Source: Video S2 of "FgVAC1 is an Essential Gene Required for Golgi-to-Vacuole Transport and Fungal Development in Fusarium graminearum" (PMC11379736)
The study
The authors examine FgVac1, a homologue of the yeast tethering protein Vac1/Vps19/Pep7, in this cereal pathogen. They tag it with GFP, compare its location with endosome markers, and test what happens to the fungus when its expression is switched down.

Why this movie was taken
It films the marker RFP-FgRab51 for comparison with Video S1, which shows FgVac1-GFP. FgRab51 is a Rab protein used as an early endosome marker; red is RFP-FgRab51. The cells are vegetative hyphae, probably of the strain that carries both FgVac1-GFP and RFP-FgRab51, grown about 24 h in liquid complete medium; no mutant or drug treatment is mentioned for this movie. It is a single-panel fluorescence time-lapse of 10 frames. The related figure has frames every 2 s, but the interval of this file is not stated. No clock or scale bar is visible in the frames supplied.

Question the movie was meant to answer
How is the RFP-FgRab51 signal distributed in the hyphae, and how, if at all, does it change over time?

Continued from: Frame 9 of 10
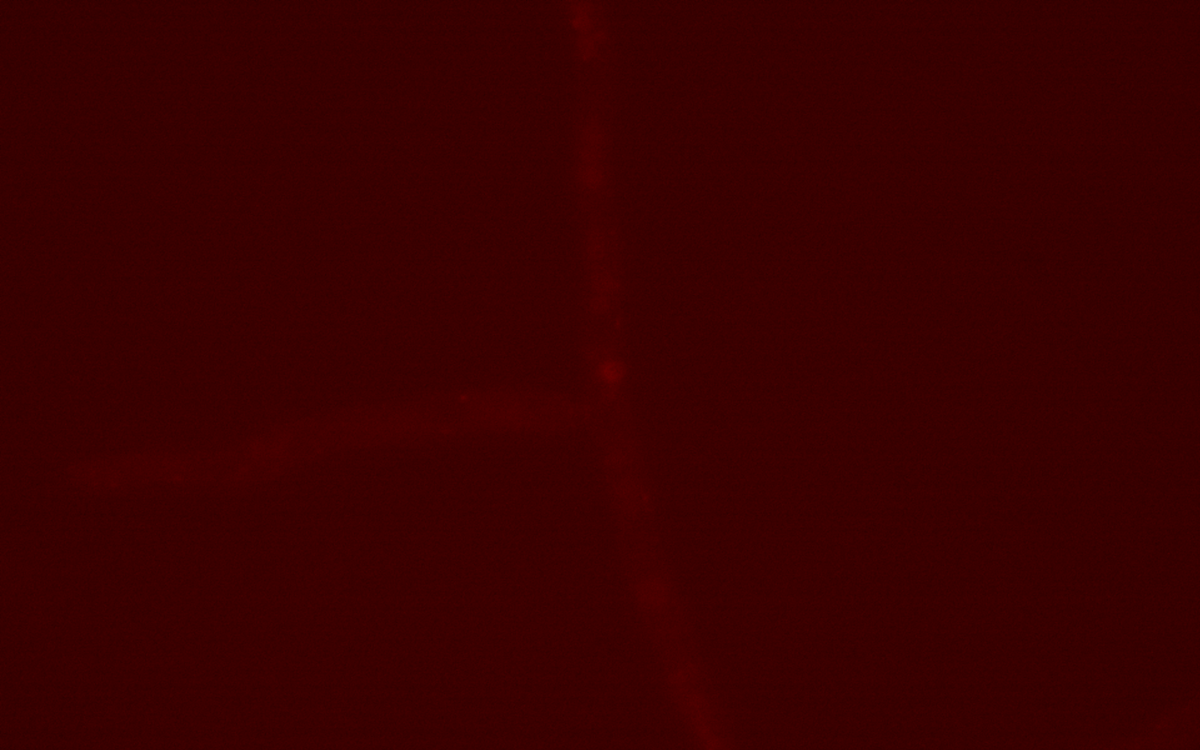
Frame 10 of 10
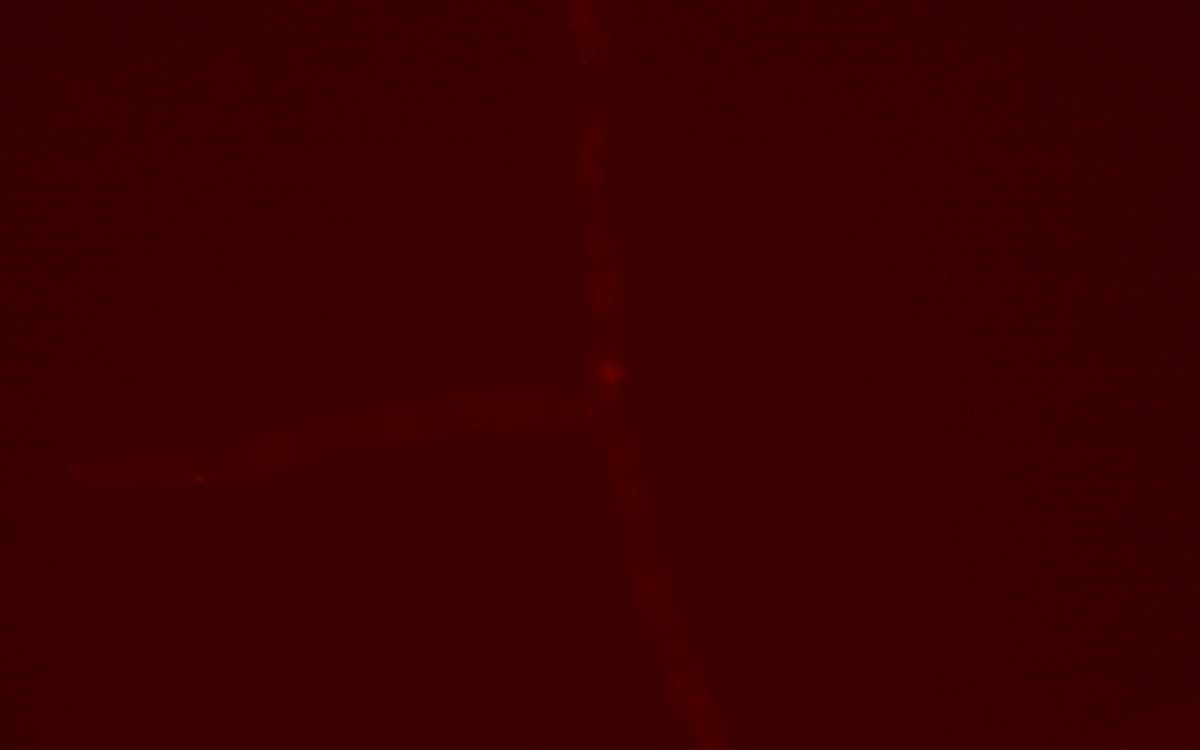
FgRab51 endosomes keep turning over at individual sites to the end, with no lasting build-up at the branch's far end. The sharp punctum on the branch's edge has faded to a trace and the elongated signal opposite it is gone from its place. The outer punctum is brighter and again lies about half a hyphal width nearer the main hypha, close to where one sat in frames 2 and 5. It has probably gone on moving back along the edge, though a new arrival or a change of focus cannot be excluded. At the branch base only weak spots remain, but Video S1 still has a clear FgVac1-GFP punctum just inside the branch in its tenth frame, so the faded RFP does not mean that the compartment has left.

In the main hypha, the punctum that seemed to be returning toward the round body has disappeared. The body does not clearly brighten, so fusion is not shown; departure, bleaching or defocus would look the same, and neighbouring bodies look blurrier here.

Overall, the movie supports small, mobile FgRab51 compartments, with pauses and probable reversals, among stationary, probably vacuolar bodies. Motor-driven transport is the likeliest explanation, but motors, microtubules and speeds remain untested here.

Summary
FgRab51 is a Rab5-type GTPase that marks early endosomes, where endocytosed cargo is sorted. In yeast, Rab5 works there with the tether Vac1 in vesicle fusion on the route to the vacuole. Only frame numbers are available as times. In frame 1, RFP-FgRab51 marks many small puncta, often near the cell edge and clustered at the branch base, among larger, diffusely filled bodies. By frame 3 the puncta have rearranged while the large bodies hold position, so independent movement, probably by motors, explains this better than bulk flow. Through frames 3–6 some puncta stay near their sites while others come and go. A punctum in the outer branch can be found in every frame within a stretch about two hyphal widths long; if it is one endosome, it moves toward the main hypha in frames 2–4, outward to frame 8, and back by frame 10. One near the branch base lingers through frame 8, then largely fades. By frame 10 few distinct puncta remain, and the hyphal signal has fallen by about two thirds. Video S1, of the same hyphae, still shows FgVac1-GFP puncta at the branch base and in the outer branch then, so the decline is mostly bleaching rather than endosome loss. No delivery to a vacuole or fusion is shown.

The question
The movie answers this partly. The distribution is clear in frame 1: RFP-FgRab51 occupies scattered puncta along both hyphae, plus larger diffuse bodies and haze, without build-up at the branch's far end. The change is also clear: puncta at the branch base, mid-branch and outer branch differ between frames, while the large bodies stay in place. This supports mobile early endosomes that pause and probably reverse. Speed and individual identity remain unresolved, because the frame interval is unstated and puncta cannot be matched securely. This movie alone cannot show overlap with FgVac1, but Video S1 shows the same field. In frames 3–10, 31 of 60 distinct FgRab51 puncta lie beside an FgVac1-GFP punctum in the same-numbered frame, against about 10 when frames are mismatched. The two proteins thus often share compartments; the match need not be complete, since small position differences suggest the channels were not recorded at the same instant.

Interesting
1. The round body just above the junction keeps about 43% of its first-frame signal at frame 10, while other bodies measured keep roughly 18–29%. FgVac1-GFP is not clearly excluded from its site, unlike several other bodies. It may hold more RFP, bleach less, or differ in depth or type. I am confident of the contrast, not the cause. Z-stacks, with photobleaching of single bodies, would separate these.

2. The large bodies may be vacuoles containing RFP released from degraded fusion protein; nuclei or late endosomes are alternatives. Several are dark for FgVac1-GFP in Video S1, which fits vacuoles or nuclei. At least one neighbouring body in the branch is dark for both proteins, so there are probably two kinds of organelle, perhaps RFP-filled vacuoles and RFP-free nuclei. FgRab5A (FgRab51) has been reported among Rabs found at early endosomes, plasma membrane and vacuoles [PMC10441910]. My confidence is moderate. CMAC, a nuclear marker and FgRab7 should be imaged together, and a vacuolar protease mutant or immunoblot would test for released RFP.

3. A punctum just inside the branch base persists within a small distance while others turn over, and an FgVac1-GFP punctum occupies the same site in all ten frames of Video S1. The branch is pinched there and FgVac1-GFP brightness steps sharply between branch and main hypha, so a septum probably crosses the base. It may slow or hold endosomes, but one site in one branch is weak evidence. Fast imaging of many branches with labelled microtubules and a septum stain, followed by benomyl treatment, would test this.

